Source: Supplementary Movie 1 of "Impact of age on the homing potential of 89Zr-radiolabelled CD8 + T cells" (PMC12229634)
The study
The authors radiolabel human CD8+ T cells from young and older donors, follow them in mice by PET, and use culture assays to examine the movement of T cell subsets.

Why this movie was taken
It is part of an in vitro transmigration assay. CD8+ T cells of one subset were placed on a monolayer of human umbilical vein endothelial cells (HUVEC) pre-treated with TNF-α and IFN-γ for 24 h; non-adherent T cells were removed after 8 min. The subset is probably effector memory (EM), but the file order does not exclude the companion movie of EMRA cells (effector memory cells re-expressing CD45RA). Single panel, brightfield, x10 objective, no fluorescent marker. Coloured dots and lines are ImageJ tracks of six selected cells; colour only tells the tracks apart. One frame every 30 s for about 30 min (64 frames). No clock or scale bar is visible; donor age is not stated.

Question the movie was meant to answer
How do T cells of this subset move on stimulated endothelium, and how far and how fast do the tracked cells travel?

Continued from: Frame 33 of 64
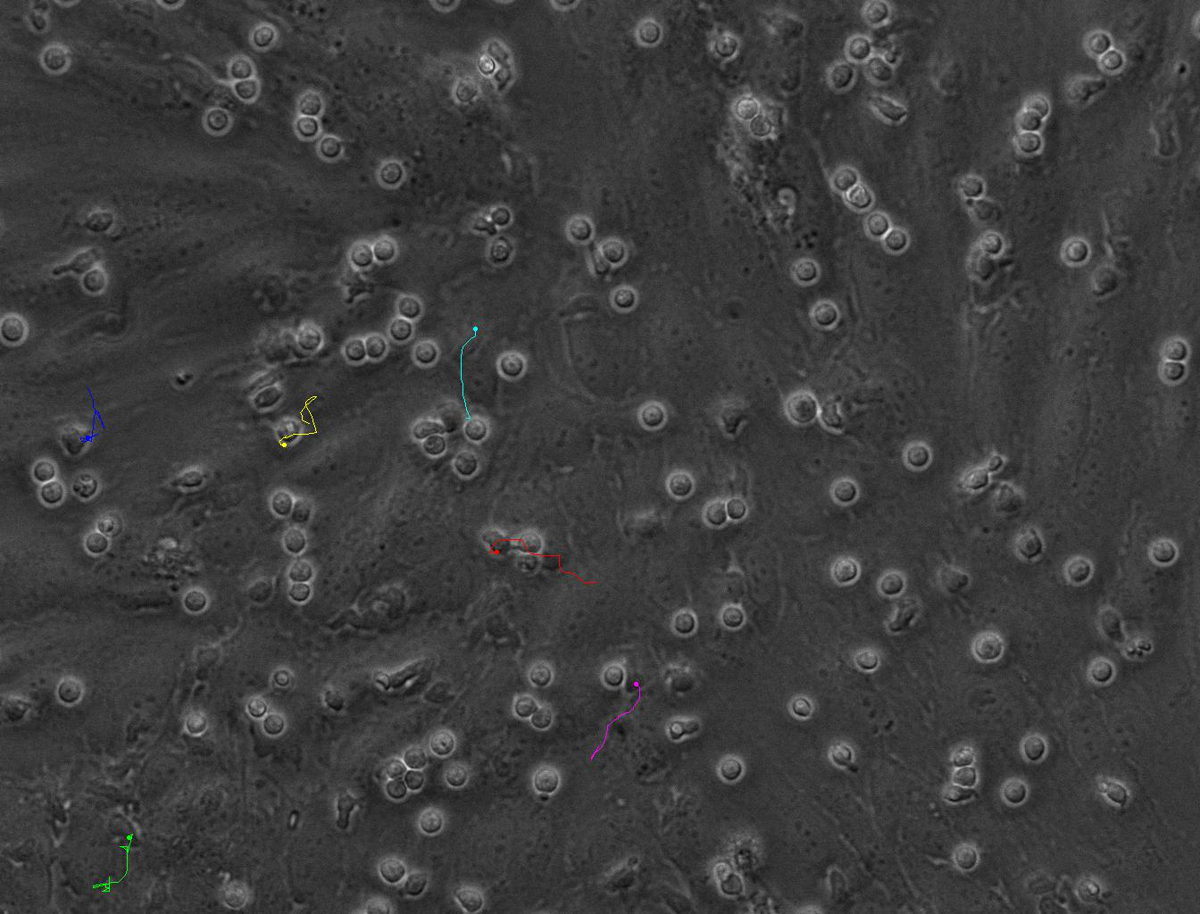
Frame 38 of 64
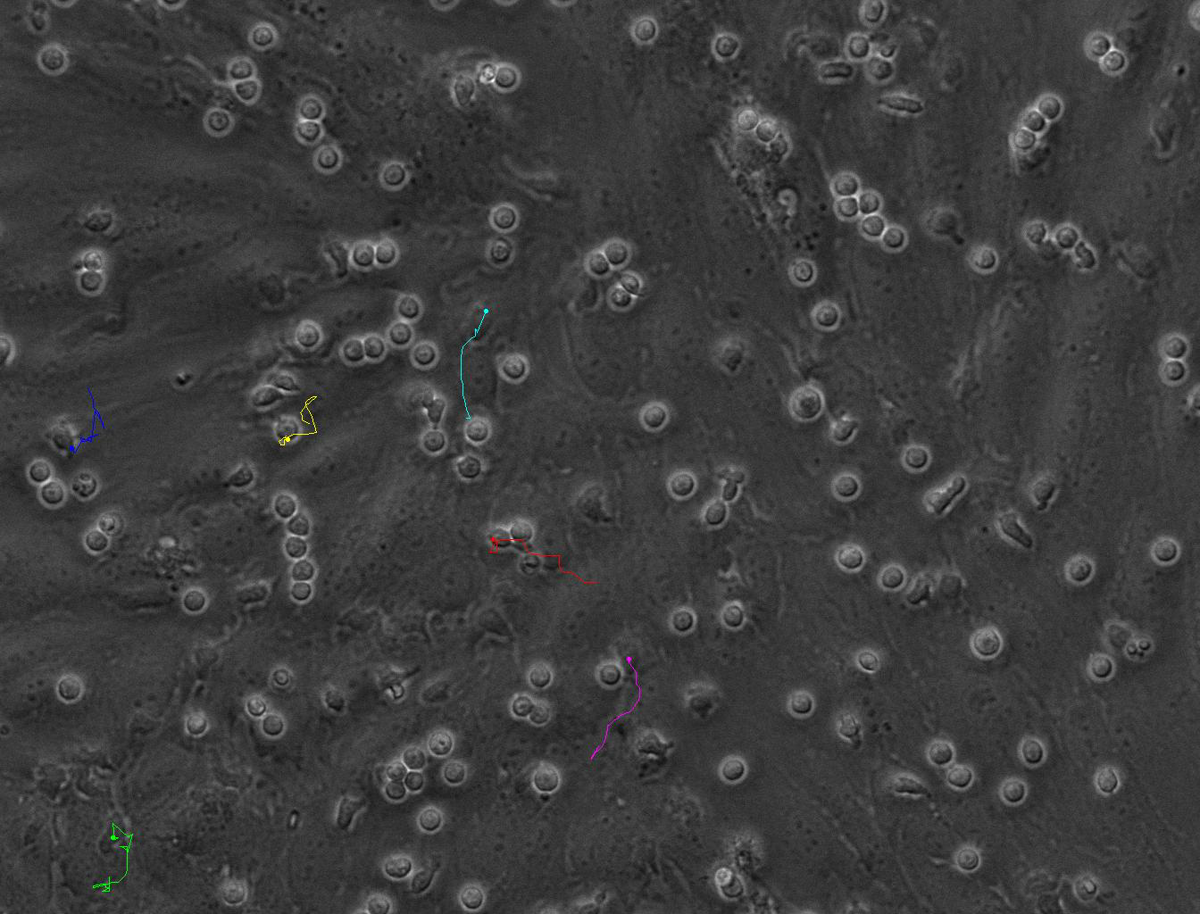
A flattened CD8+ T cell on the right gives the clearest release yet from a round partner. It spreads sideways from beside or beneath that partner, becomes a halo-free fan joined by a narrowing tail, and breaks free within about 2.5 min, ending about two diameters away while the round cell hardly moves. Sub-endothelial crawling is possible. Probably the crawler's traction outweighed the contact, while the partner's own adhesion to the endothelium held it in place.

Just above, the opposite happens: a round cell follows its flat companion for more than three diameters until they meet another round cell, so contact strength against substrate grip may decide between towing and release. In a nearby chain, a cell overlapping its neighbours emerges round and haloed within about 30 s, so overlap alone does not indicate crossing.

Near centre-right, the nearly invisible flat cell shows only as faint lines as it slips past the pair, and the round cell it touches elongates within 2 min and starts to separate from its partner. Timing alone cannot show contact-triggered activation. Tracked cells move about a diameter or less; the two with the straightest paths continue largely on course.

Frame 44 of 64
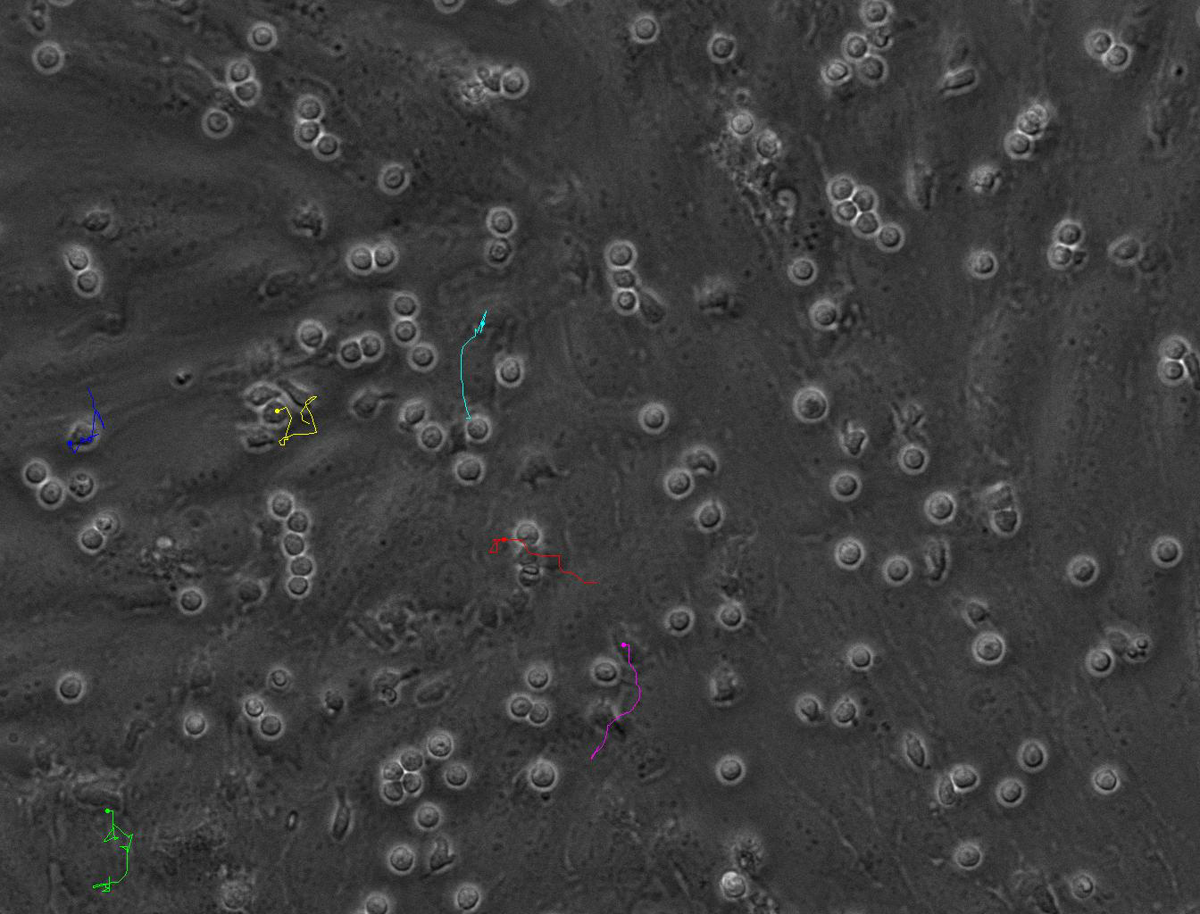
CD8+ T cells are still leaving their groups, but the departures now end differently. On the right, a flat cell at the foot of a chain stretches away, detaches and moves about two diameters in 3 min. It then becomes compact and haloed, so this cell was probably still apical. A cell from the nearby trio first rounds up, then elongates and moves a similar distance, leaving its neighbours in place. The fan freed earlier narrows and crawls on without a halo, which is compatible with sub-endothelial movement. Near centre-right, faint wrinkles creep away on the far side of the former pair: probably the outline cell, which has kept no halo for several minutes and so remains the strongest crossing candidate.

Lower right, a dumbbell-shaped cell rounds up within about 1.5 min, while two flat neighbours come together and overlap. A faint cell beside a round one extends thin, branching processes, perhaps actin-driven probing, but advances little.

Directional persistence looks temporary: of the two straightest tracked paths, one now turns back and the other slows. Only the left-cluster and lower-left cells travel more than a diameter.

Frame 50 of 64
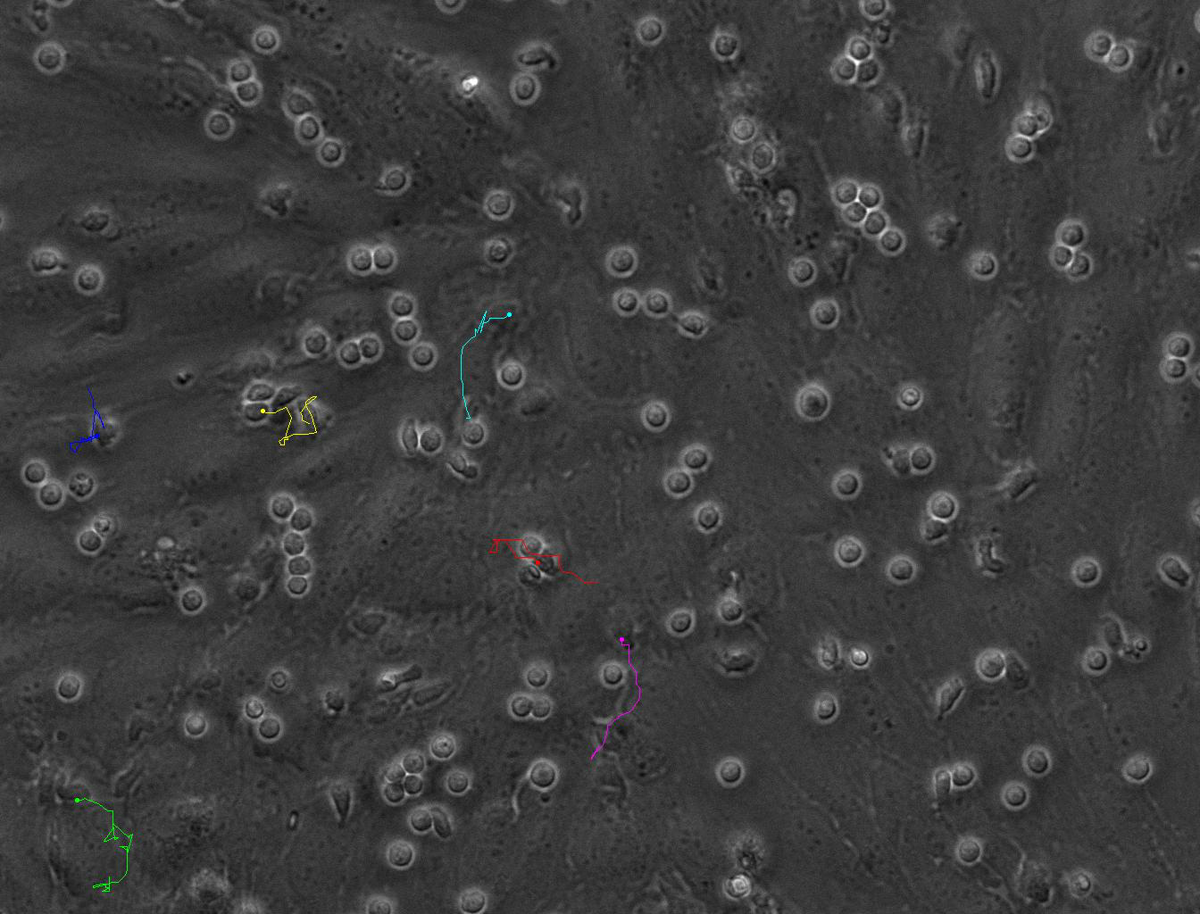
Crawling CD8+ T cells now pass their arrested neighbours as well as towing or leaving them. On the right, a flat cell reaches a large round one, overlaps it and emerges on the opposite side within about 2 min, while the round cell hardly moves. Sub-endothelial passage beneath an apical cell would explain this, but squeezing underneath on the apical side would too. The overlapping flat pair nearby slides apart by more than two diameters, so their contact was transient.

The faint cell with branching processes retracts them, elongates, then becomes round and haloed. It was therefore probably apical, unless it crossed back; low contrast alone is weak evidence for crossing.

Above the centre, a crawler leaves the foot of a three-cell chain and the nearest round cell shifts about one diameter after it, again consistent with towing.

The tracked cell below the centre doubles back along its path by nearly two diameters in 3 min, a fast run for a tracked cell. Two others turn onto new courses and travel just over a diameter, the far-left one retraces about one, and the remaining two move less.

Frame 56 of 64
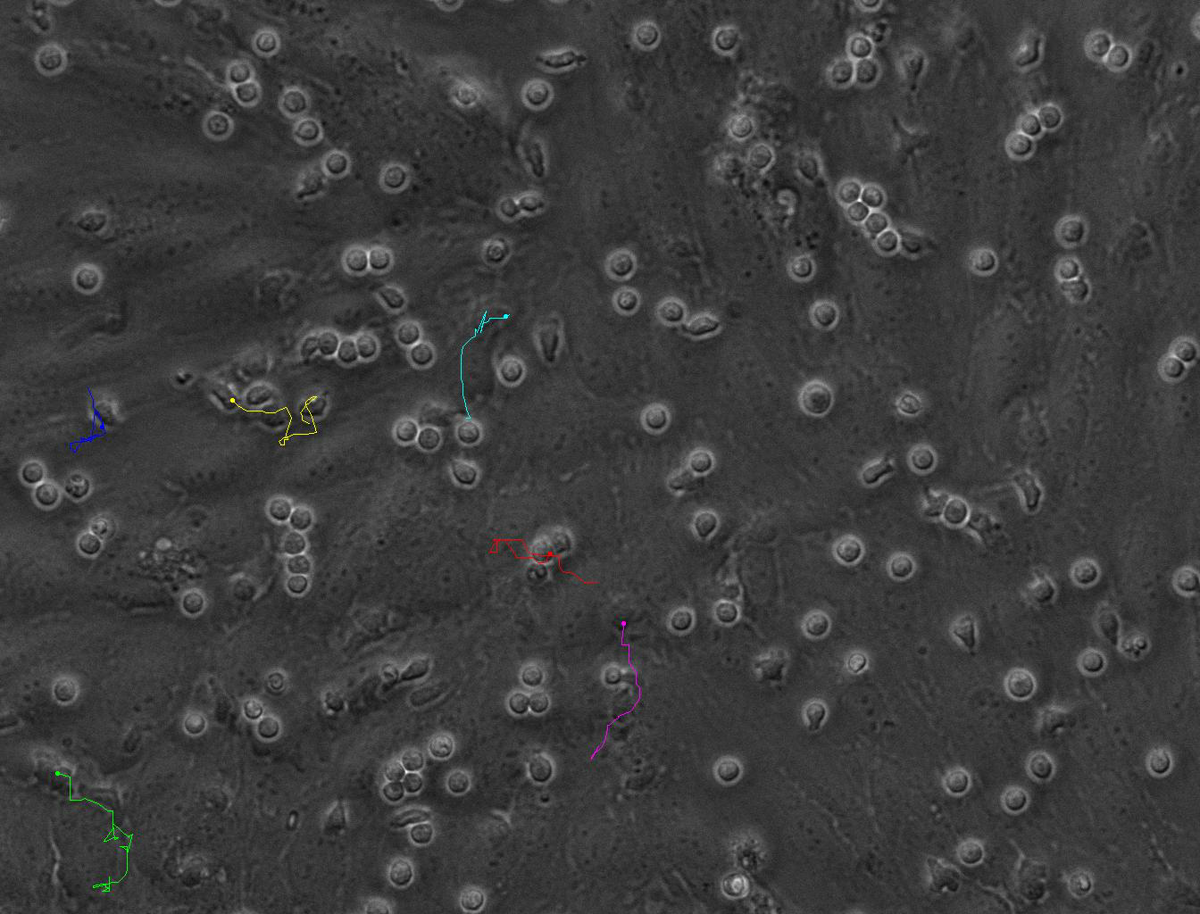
A passing CD8+ T cell can also tow the cell it passes, which changes how I read the flat crawler on the right. After emerging beyond the large round cell, it moves on more than two diameters and the round cell follows for about one and a half, until a gap opens. A crawler wholly beneath the endothelium could hardly pull an apical cell, so it probably squeezed past on the apical side.

Contacts are also exchanged: near centre-right, a flat cell leaves one round partner and joins the next within about 2 min. Just beside it, a haloed cell puts out a small protrusion, elongates, then travels about a diameter, so polarisation again precedes movement. Lower down, a faint, elongated cell rounds up with a halo, while another leaves its stationary partner and moves about four diameters.

The left-cluster and lower-left tracked cells advance about one and a half diameters; the others move less than one.

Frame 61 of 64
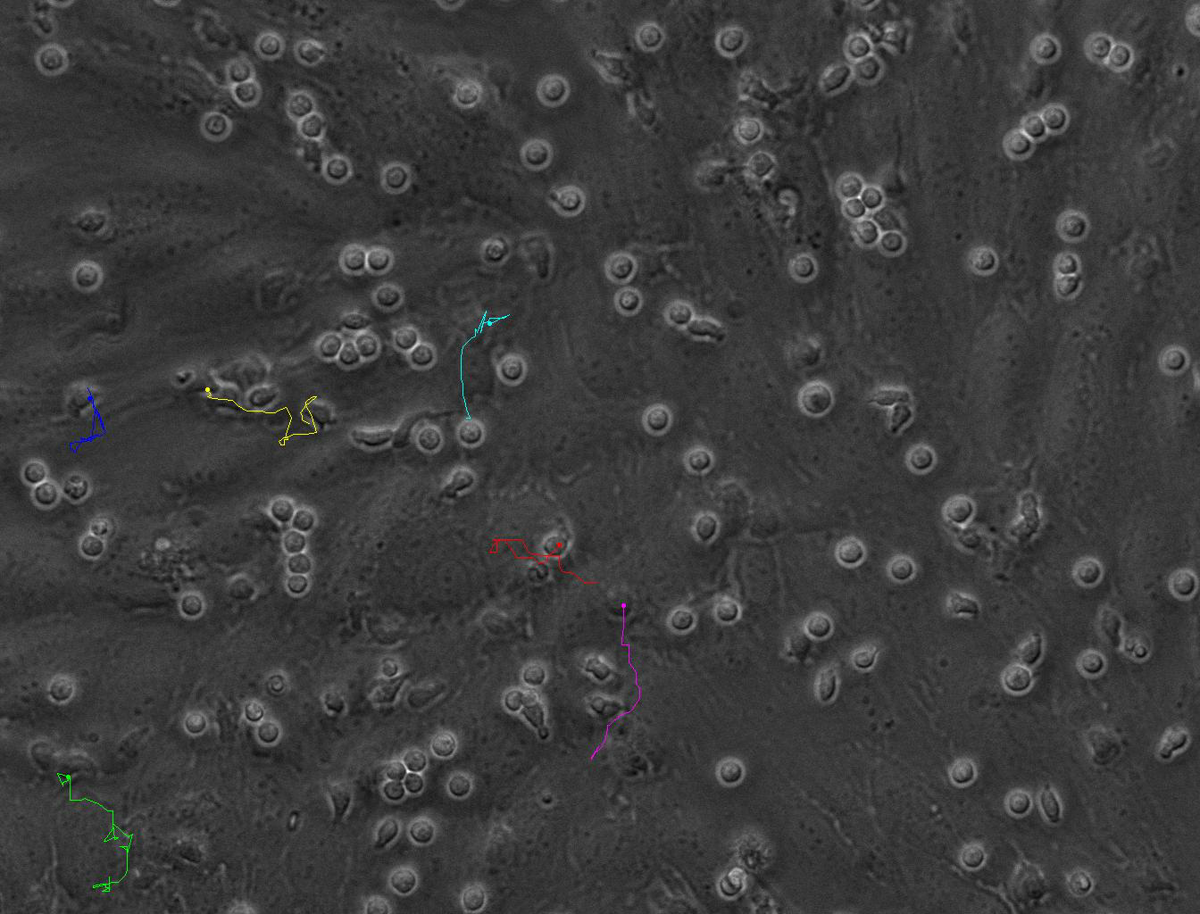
The CD8+ T cells are still being recruited from arrest into crawling late in the assay, so integrin and chemokine signalling probably persists in some cells while others are rounding up. In the trio below the centre, one of three round members stretches into a tailed shape within about a minute, and at least two haloed cells on the right elongate, one then travelling about a diameter.

Near centre-right, a small haloed cell starts to deform just before an approaching crawler touches it; the two overlap and end as a flat, angled pair. That order weakens the contact-triggered activation I considered earlier. Below them, a flat cell leaves its round partner and joins another flat cell, while its former neighbour slides around that partner. A further crawler covers more than two diameters to reach the large round cell that had been towed, which is now nearly stationary.

The flat crawler that did the towing moves on alone at lower right and spreads into a faint fan. It was pulling an apical cell minutes ago, so a thin apical spread is at least as likely as crossing. Among tracked cells, the left-cluster and far-left ones advance just over a diameter.

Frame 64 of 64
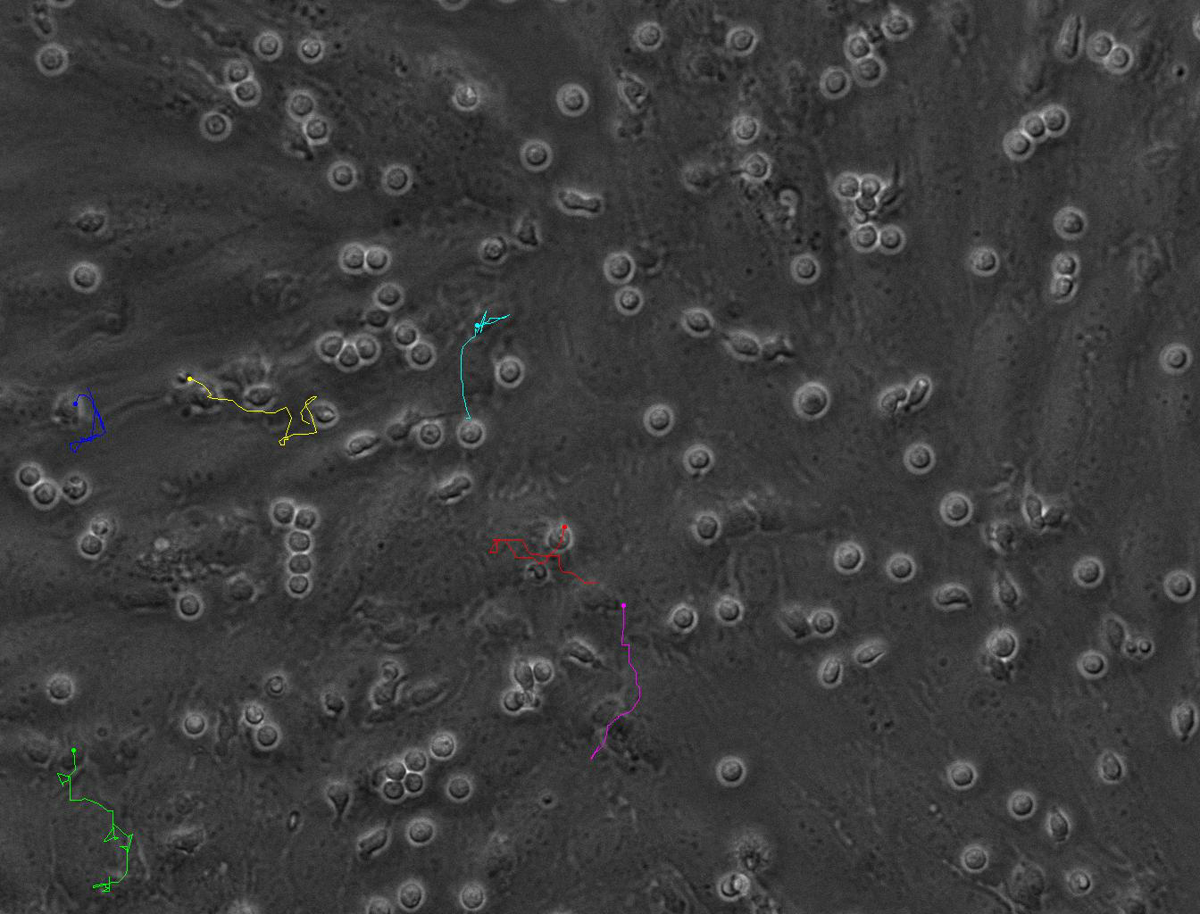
The CD8+ T cells end the assay as they began, moving in and out of crawling rather than crossing together. The faint fan at lower right becomes compact and haloed within 1.5 min, which supports its having been apical. Meanwhile two round cells, one above the centre and one near the top right, have just elongated, so polarisation is still starting.

On the right, an elongated crawler slips past or beneath a large round cell within about a minute, and the round cell shifts over one diameter to the opposite side. This exchange of places fits direct apical contact and a weak hold on the endothelium. Nearby, a flat cell leaves its stationary partner; near centre-right another crawls off to meet a faint cell.

The lower-left tracked cell advances about a diameter, the others less. The six tracks extend only about three to six diameters from their starts, with turns and loops, suggesting intermittent local search. Brightfield leaves the number that crossed unresolved.

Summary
CD8+ T cells on cytokine-treated endothelium probably hold on through integrins triggered by chemokines, polarise, crawl by actin and myosin activity, and sometimes cross. At 0 min the cells were already mixed: round and haloed, elongated, or flat and dark. By 2.5 min crawlers had separated from arrested cells, and many round cells held almost the same place for the full 31.5 min.

Cells polarised, flattened and rounded up again at different times throughout, so activation was staggered and reversible. From about 3 min onward, crawlers towed round partners or broke free of them. From about 12 min, flat crawlers also slipped past round cells, sometimes pulling them or exchanging places. From 21.5 min, several flat or faint cells became compact and haloed again, weakening low contrast as evidence of crossing. One cell that lost its halo at about 12 min remained a barely visible outline while it crept past a round pair, and is the best crossing candidate. New cells were still polarising at the end, so the population never advanced together and showed no clear endpoint.

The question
The movie answers this partly. The cells move intermittently, with pauses, turns and reversals. In frame 64 the far-left tracked cell lies about one diameter from its start, after a looping path; the one below the centre ends about three away, the one right of the centre-left cluster about four, and the other three about six. Net displacement is thus about 0.03–0.2 diameters per minute. The drawn paths are longer, roughly 9–17 diameters, or about 0.3–0.6 per minute, and the fastest tracked run covers nearly two diameters in 3 min. Without a scale bar, absolute values are unavailable. In the paper's companion movie, some tracked cells go much farther: two end about nine diameters away after half the recording and one about 18 at the end. Subset identity is only probable and six hand-picked cells cannot represent it, so that contrast cannot yet be assigned to EM against EMRA. Crossing is unresolved.

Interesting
First, crawlers drag round partners (frames 11, 16, 33, 38, 56). T cell–T cell adhesion, perhaps LFA-1 with ICAM-1, may let unpolarised cells travel passively. I am fairly sure of the towing, but not of the molecules or whether it persists under flow. Sparse seeding, LFA-1 blockade and flow would test this.

Second, flat, faint cells can regain a halo (frames 44, 50, 56, 64), whereas the near-invisible outline cell (frames 25–44) did not. The first may be thin apical cells, or cells that crossed back; I favour thin apical cells. The second more probably lies beneath the endothelium. Confocal imaging with labelled T cells and VE-cadherin would place them.

Third, some untracked crawlers cover two to four diameters within about 3 min, whereas the tracked cells, several of them flat and faint, usually move one and a half or less. In another T cell assay, cells crawling under the endothelium were flattened and slower (PMC5810271), so depth may explain this, or the selection of cells may bias the measured speed. The contrast is visible, its cause uncertain. Tracking every cell, classified by depth, would separate these explanations.

